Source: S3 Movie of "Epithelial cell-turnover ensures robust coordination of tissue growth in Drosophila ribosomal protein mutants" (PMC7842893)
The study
The authors compare wing imaginal discs, the larval tissues that form the adult wings, in wild-type Drosophila and in Minute mutants, which carry only one working copy of a ribosomal protein gene and develop slowly. They examine cell division, cell death and wing shape.

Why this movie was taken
It is the wild-type reference in a set of three movies of wing disc eversion outside the animal; the other two show RpS3/+ discs, and RpS3/+ discs expressing the caspase inhibitor p35. Genotype here: FRT82B, Ubi-GFP/+. GFP is expressed ubiquitously and marks the tissue generally; it is shown in grey on black and does not report a specific activity. Two separate discs are in the first frame, in a single panel. The caption says the discs came from larvae; the Methods say white pupae, cultured in M3 medium with 2% serum and 0.5% methylcellulose. Leica SP8 confocal, one image every 10 min, for over 12 h; exact total time is not stated. No clock or scale bar is visible in the frames supplied.

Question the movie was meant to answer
How, if at all, does the shape of wild-type wing discs change over time in culture?

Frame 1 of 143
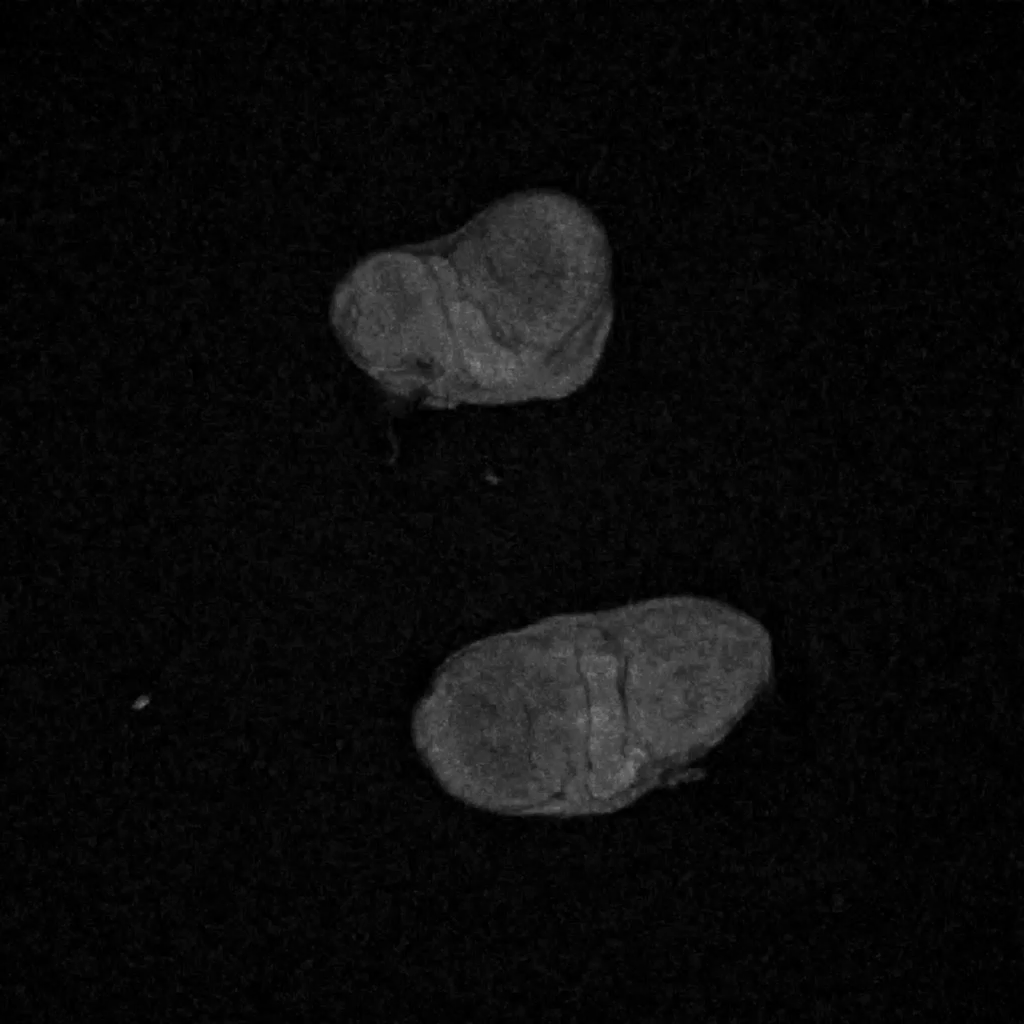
Each wing disc is a flattened epithelial sac holding the future wing and half of the dorsal thorax. On one face lies the disc proper, a sheet of tall columnar cells divided into wing pouch, hinge and notum; a thin squamous peripodial epithelium covers the other. Around pupariation in the animal, a pulse of the steroid hormone ecdysone triggers eversion: the pouch bends along its future margin so that dorsal and ventral wing surfaces come together, columnar cells shorten and spread, the matrix is remodelled, and the peripodial layer contracts and opens to let the wing out. A disc isolated in medium shows how much of this the tissue can do by itself, and these wild-type discs set the standard for the RpS3/+ discs.

Both discs are still compact and closed, with no wing blade projecting. Dark clefts, probably hinge folds where the epithelium dips inward, cross the middle of each disc and separate two lobes. The larger rounded lobe is probably the pouch and the smaller the notum, more confidently in the upper disc, where a curved groove borders the pouch. That disc is more bent, which could mean slightly later staging or just a different lie. Ubi-GFP shows only where tissue is.

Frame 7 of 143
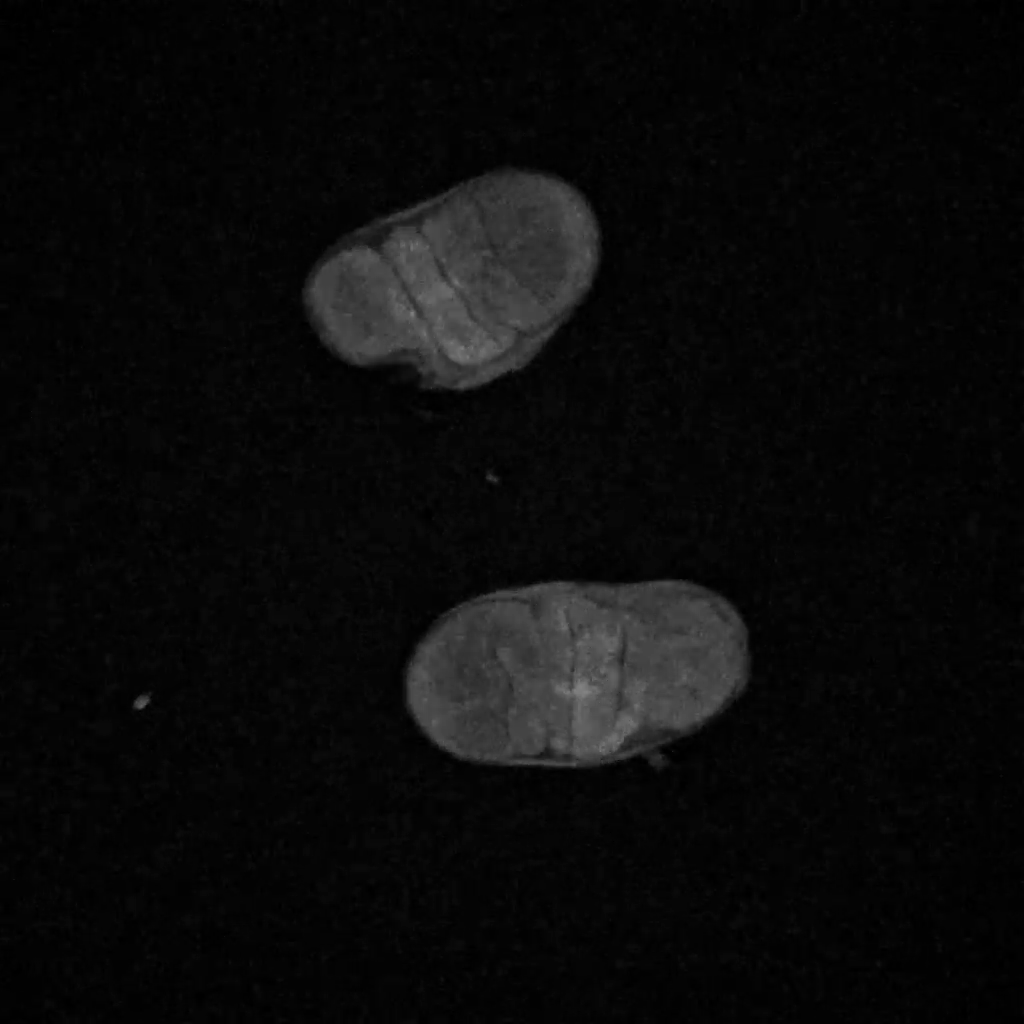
Over this first hour both discs change posture and relief but have not everted: each remains a closed sac, with no wing projecting. The upper disc straightens out of its initial bend, and the lower one turns slightly and becomes somewhat shorter and narrower in outline. Three roughly transverse clefts now separate the two lobes in both discs, matching the notum-hinge, hinge-hinge and hinge-pouch folds known from late larval discs. The cleft nearest the lower disc's probable pouch sharpens within about 20 to 30 minutes. Because these folds normally form before pupariation, the tissue is probably deepening existing folds or settling so that the optical section cuts them better.

The straightening suggests the upper disc's bend was at least partly posture, rather than evidence of later staging. A thin outer layer bridges the notches between its lobes, probably peripodial epithelium still spanning the disc proper. Its early contraction could contribute to the lower disc's compaction, but rolling could produce the same change.

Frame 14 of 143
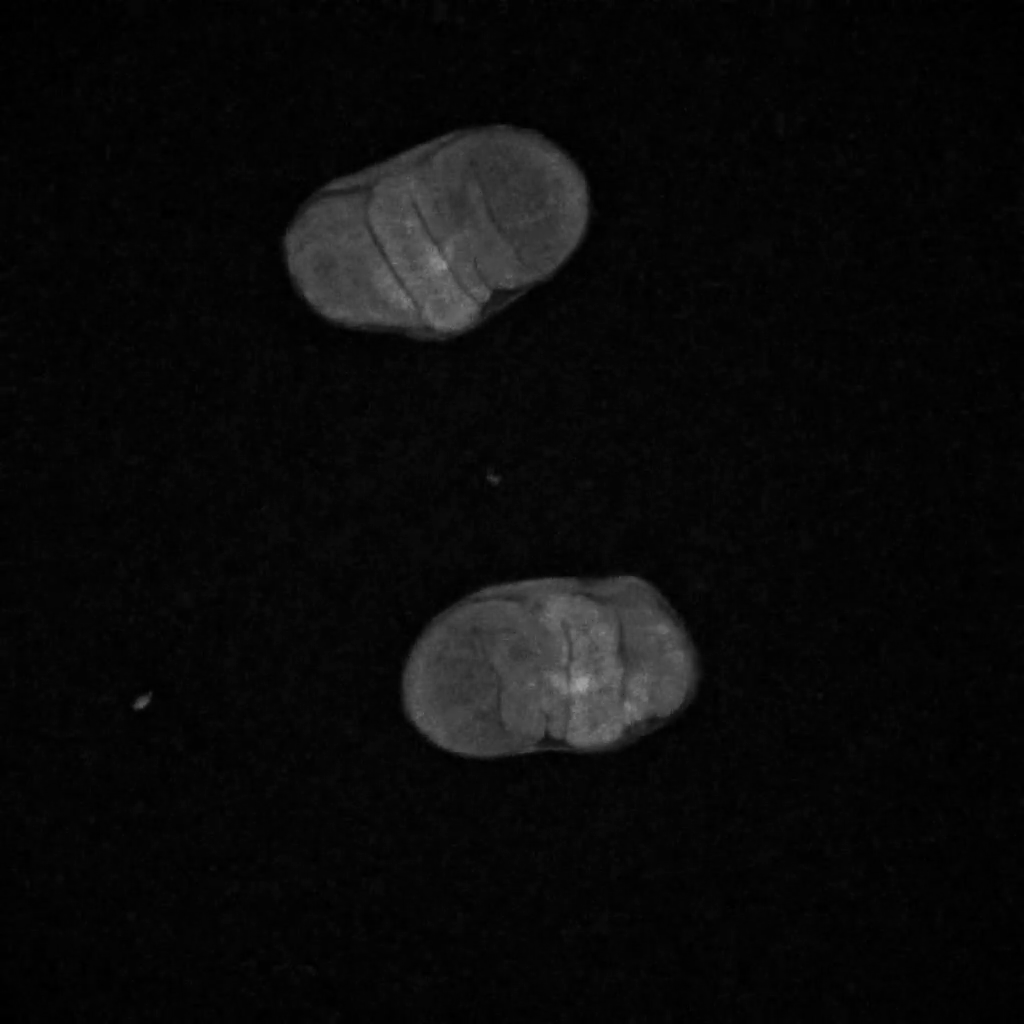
The lower disc is shortening almost entirely at its probable notum end, while pouch and hinge keep their dimensions. Over about 70 minutes the stretch from the last cleft to the notum tip loses over a third of its length, gradually, and the tissue left there looks brighter and more mottled. Rolling of the whole disc, raised earlier, therefore fits less well. The notum is probably curling out of the optical section, perhaps drawn by peripodial tension, though in-plane contraction could contribute; one section cannot separate them.

The upper disc does not shorten. Its notch between notum and hinge closes within about 20 minutes, as the disc shifts position and its notum lobe becomes broader. That speed and the accompanying movement suggest a settling or freed disc rather than cell-shape change.

In both discs a thin layer, probably peripodial epithelium, still spans gaps beside the hinge, and the pouches remain rounded. Neither has everted.

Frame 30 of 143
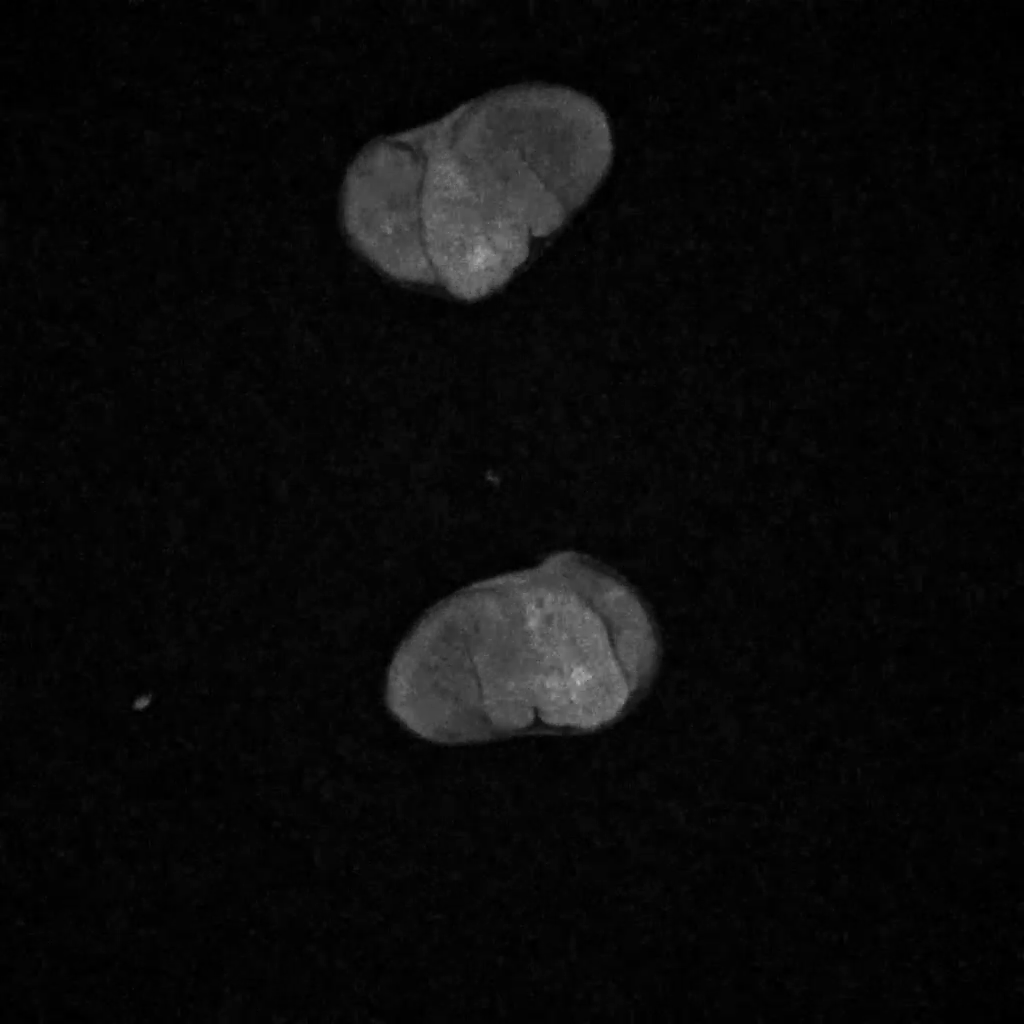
Both discs are now remodelling their hinges, probably the start of the shape change leading to eversion. The cleft in mid-hinge, sharp for most of the first half of the interval, fades in both over about 30 to 50 minutes, leaving one broad hinge block that bulges beside the notum. The notum-hinge and hinge-pouch clefts persist, so general blurring is unlikely. The hinge is probably unfolding as its columnar cells shorten and spread, although the fold could have tilted out of this optical section.

The lower disc's notum continues to shrink, to a narrow crescent behind a curved cleft. The upper disc now shortens too, and bends at the hinge so that notum and pouch angle toward each other. This shared, slow progression favours forces within the tissue over settling. Peripodial contraction could drive the bending, but a thin layer, probably peripodial, still bridges the edge notches. Neither disc has visibly opened or extended a wing blade.

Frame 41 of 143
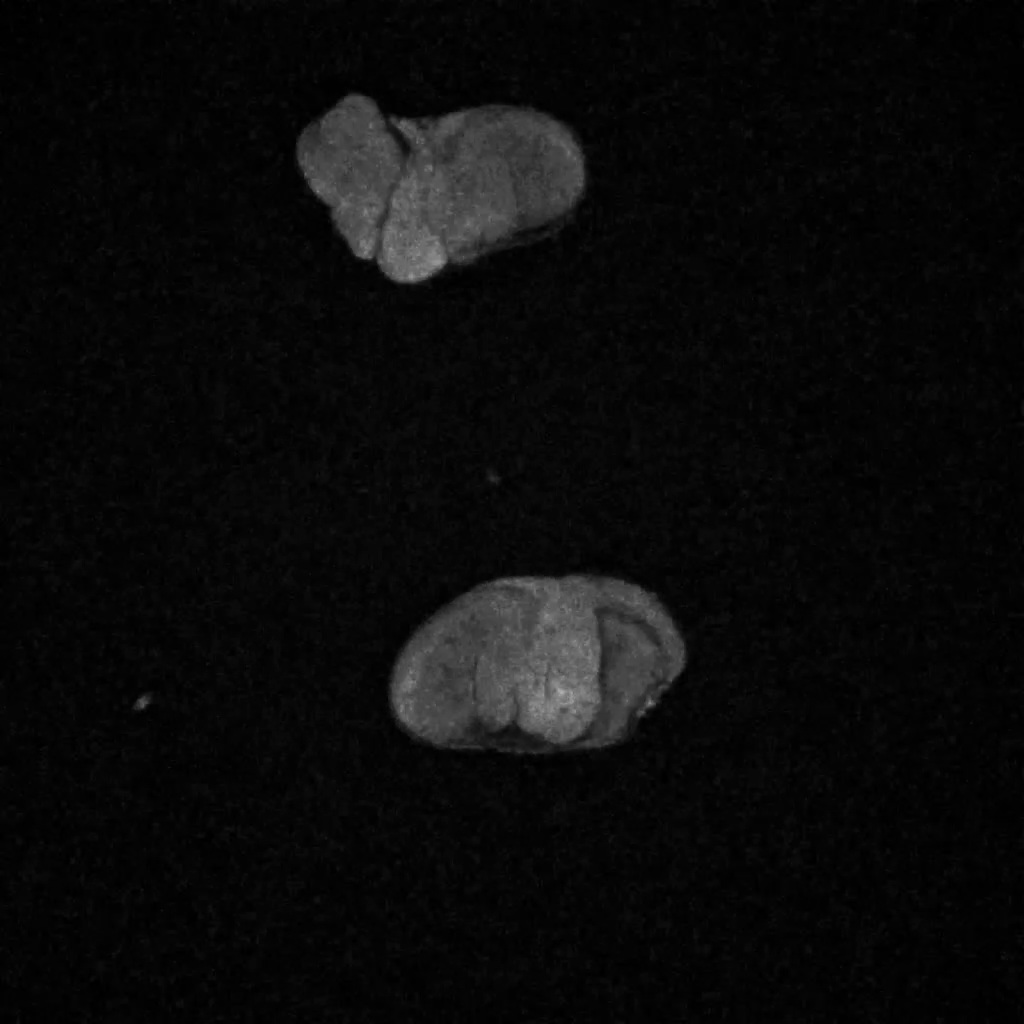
Both discs are switching from slow compaction to abrupt release at the notum, probably because the peripodial epithelium has torn or detached there. For the first hour or so they only round up further. Within about 40 minutes the upper disc's smooth notum outline then becomes lobed, and notum and hinge bulge apart across a deep cleft. A thin layer, probably peripodial, still borders hinge and pouch, so any opening is partial. The lower disc follows: in the last 20 minutes its compressed notum springs outward, a gap opens behind the hinge, and bright specks, perhaps torn or dying cells, appear at its ragged edge.

Such fast recoil suggests stored tension, and favours the notum having been held curled over irreversible contraction. In other studies of wing discs, myosin II drives peripodial contraction before the layer ruptures and retracts; no tear edge is resolved here.

A short mid-hinge cleft reappears in the lower disc, weakening my earlier unfolding interpretation. Neither pouch has yet extended as a wing blade.

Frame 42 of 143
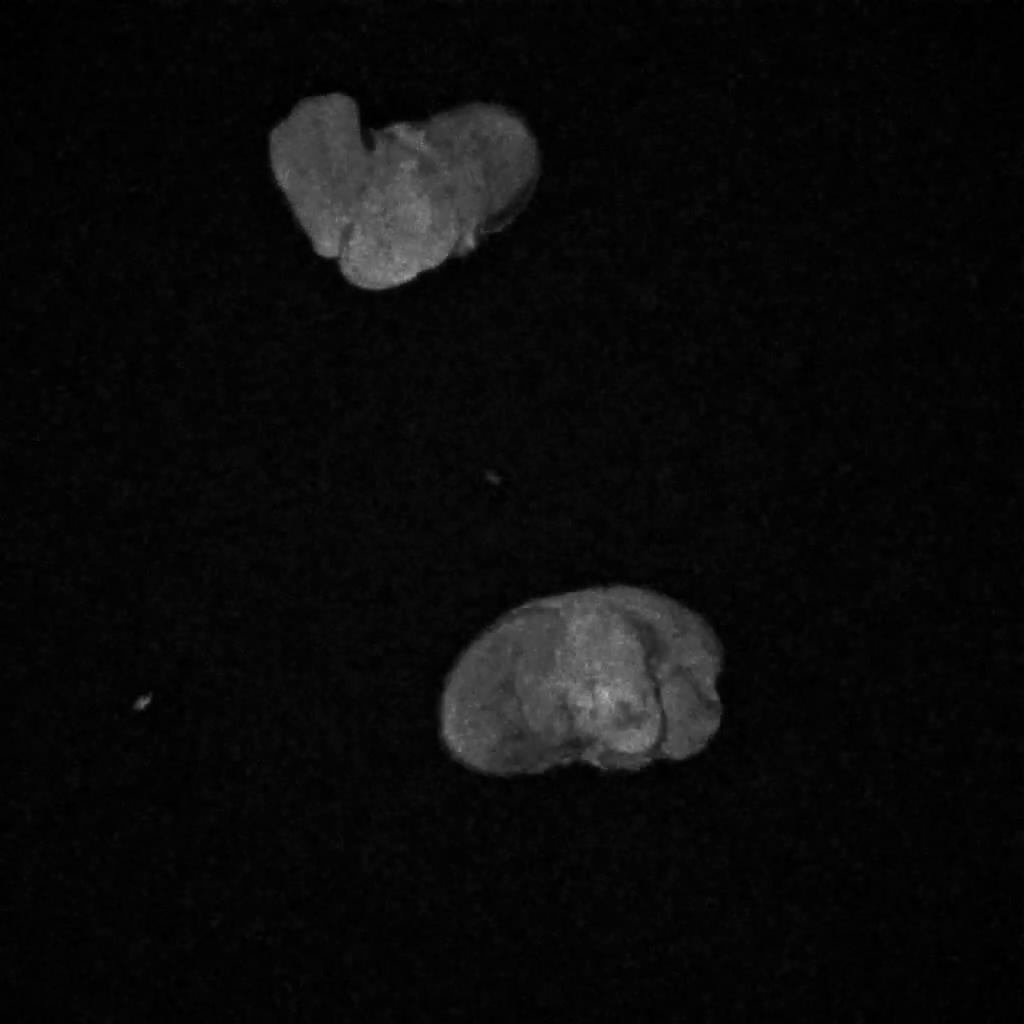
The peripodial epithelium is probably retracting from the hinge in both discs, within one 10-minute interval. In the lower disc, the thin layer that ran smoothly from pouch to notum is replaced by a ragged, crumpled strip against the hinge, and the outline caves in where it had spanned. The notum edge that carried bright specks is now a notch, with a rounded notum lobe bulging beside it and pressing toward the hinge. In the upper disc, the layer is lost beside the hinge, leaving a small bright clump, probably bunched tissue, and a remnant along the pouch, while the cleft between notum and hinge opens wide.

Bunching beside bare tissue supports rupture and recoil of a tensed sheet better than simple fading, though tilting could hide part of it. Both discs shift while nearby debris stays put, so they moved themselves rather than the stage. The lower disc's blurred hinge clefts may reflect that movement. The pouches still have not extended.

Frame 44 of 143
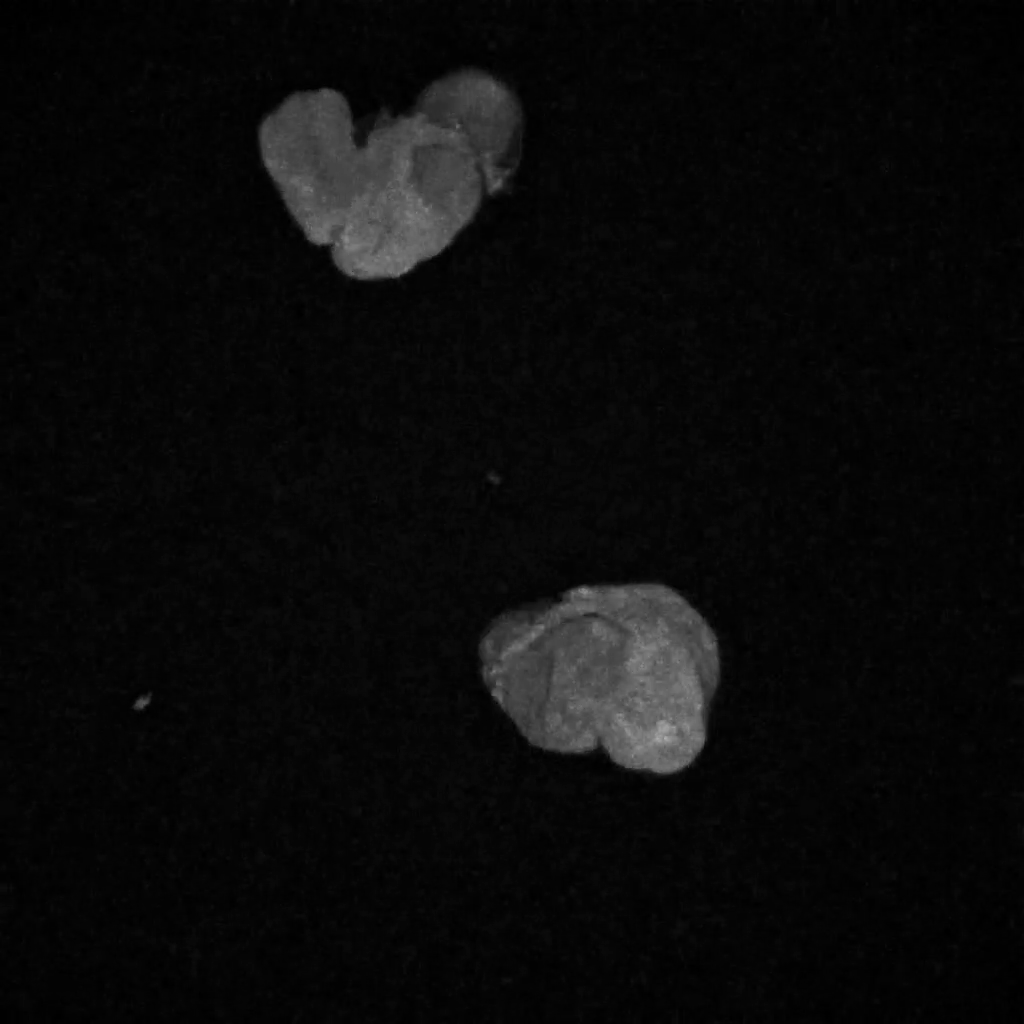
The probable peripodial epithelium is now being drawn off over the pouches, which swing relative to the hinges in both discs. In the upper disc the pouch turns away from the hinge over both 10-minute steps. It shows as a rounded, dimmer cap beyond a bright ragged edge, with bunched tissue at its outer side and a faint film still running along it. In the lower disc the notum opens first into a full rounded lobe. By the next image the disc has shortened by about a fifth: the notum is mostly hidden, and a bright, beaded band crosses the pouch well beyond the hinge-pouch cleft, leaving a dim remnant past it.

The band is probably the gathered free edge of the peripodial layer, caught partway along the pouch with uncovered tissue behind it. The dim caps may be pouch still under the covering, or tissue tilted deeper, so their smaller outline need not mean contraction. The lower disc may also have rolled. This looks like early eversion, but no flat two-layered wing blade is visible yet.

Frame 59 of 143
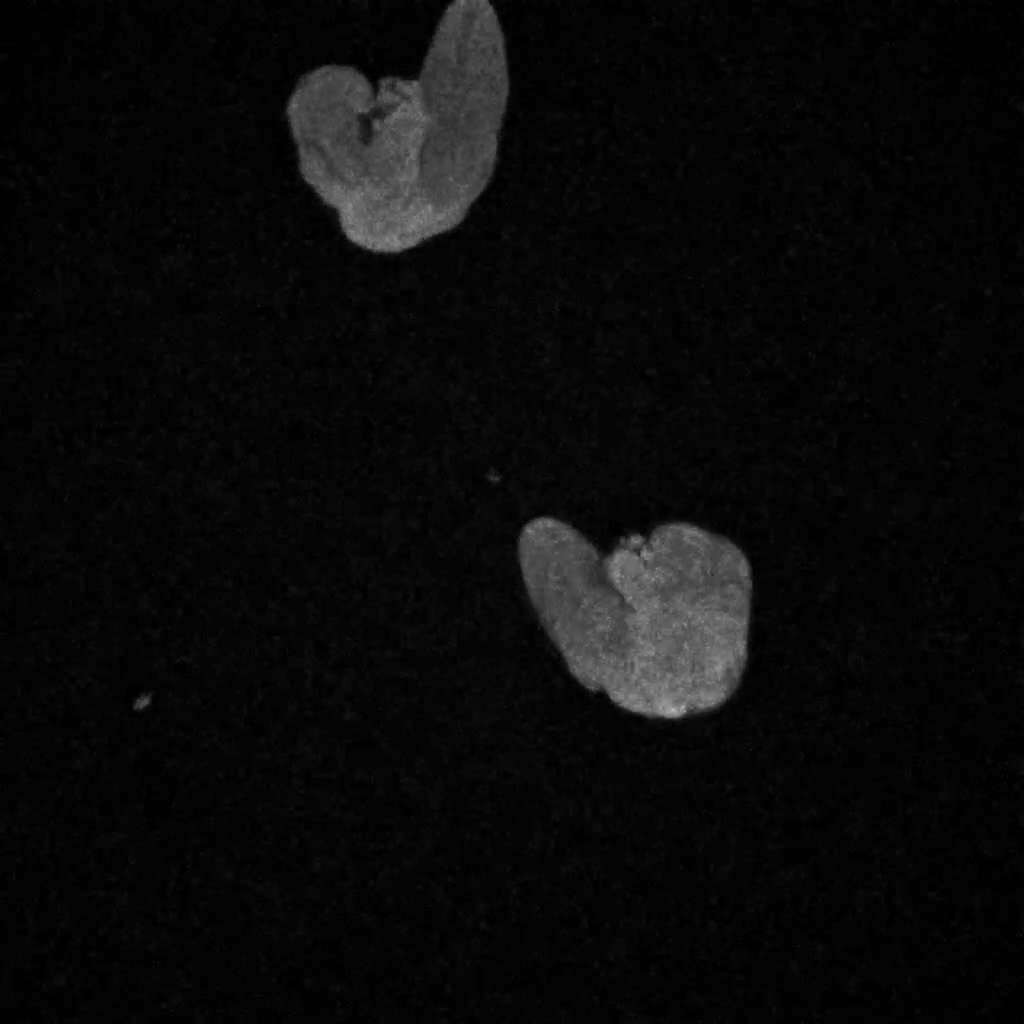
The wing discs are now everting: in both, the pouch has become a smooth, tapered tongue, the first recognisable wing blade, projecting beyond the hinge. In the upper disc, the bright bunched tissue travels out along the pouch, around its tip and onto its inner side within about 70 minutes, then settles in the crook between wing and notum. The lower disc's beaded band clears within 30 minutes, and small rounded clumps later sit in the equivalent cleft. The probable peripodial epithelium therefore seems to peel off over the pouch tip and gather between wing and notum.

The fast uncovering precedes slower elongation, so freed pouches probably lengthen as dorsal and ventral layers appose and cells shorten, spread and rearrange, as known from other wing discs (PMC11637009, PMC6035286); cell shapes are not resolved here. In the last 50 minutes the lower blade swings up beside the notum, mostly in two sudden 10-minute steps during which the whole disc shifts. The disc has therefore probably turned more than its hinge has gradually bent, and the blade's narrowing may be partly an edge-on view. The upper tip reaches the field edge, limiting length comparison.

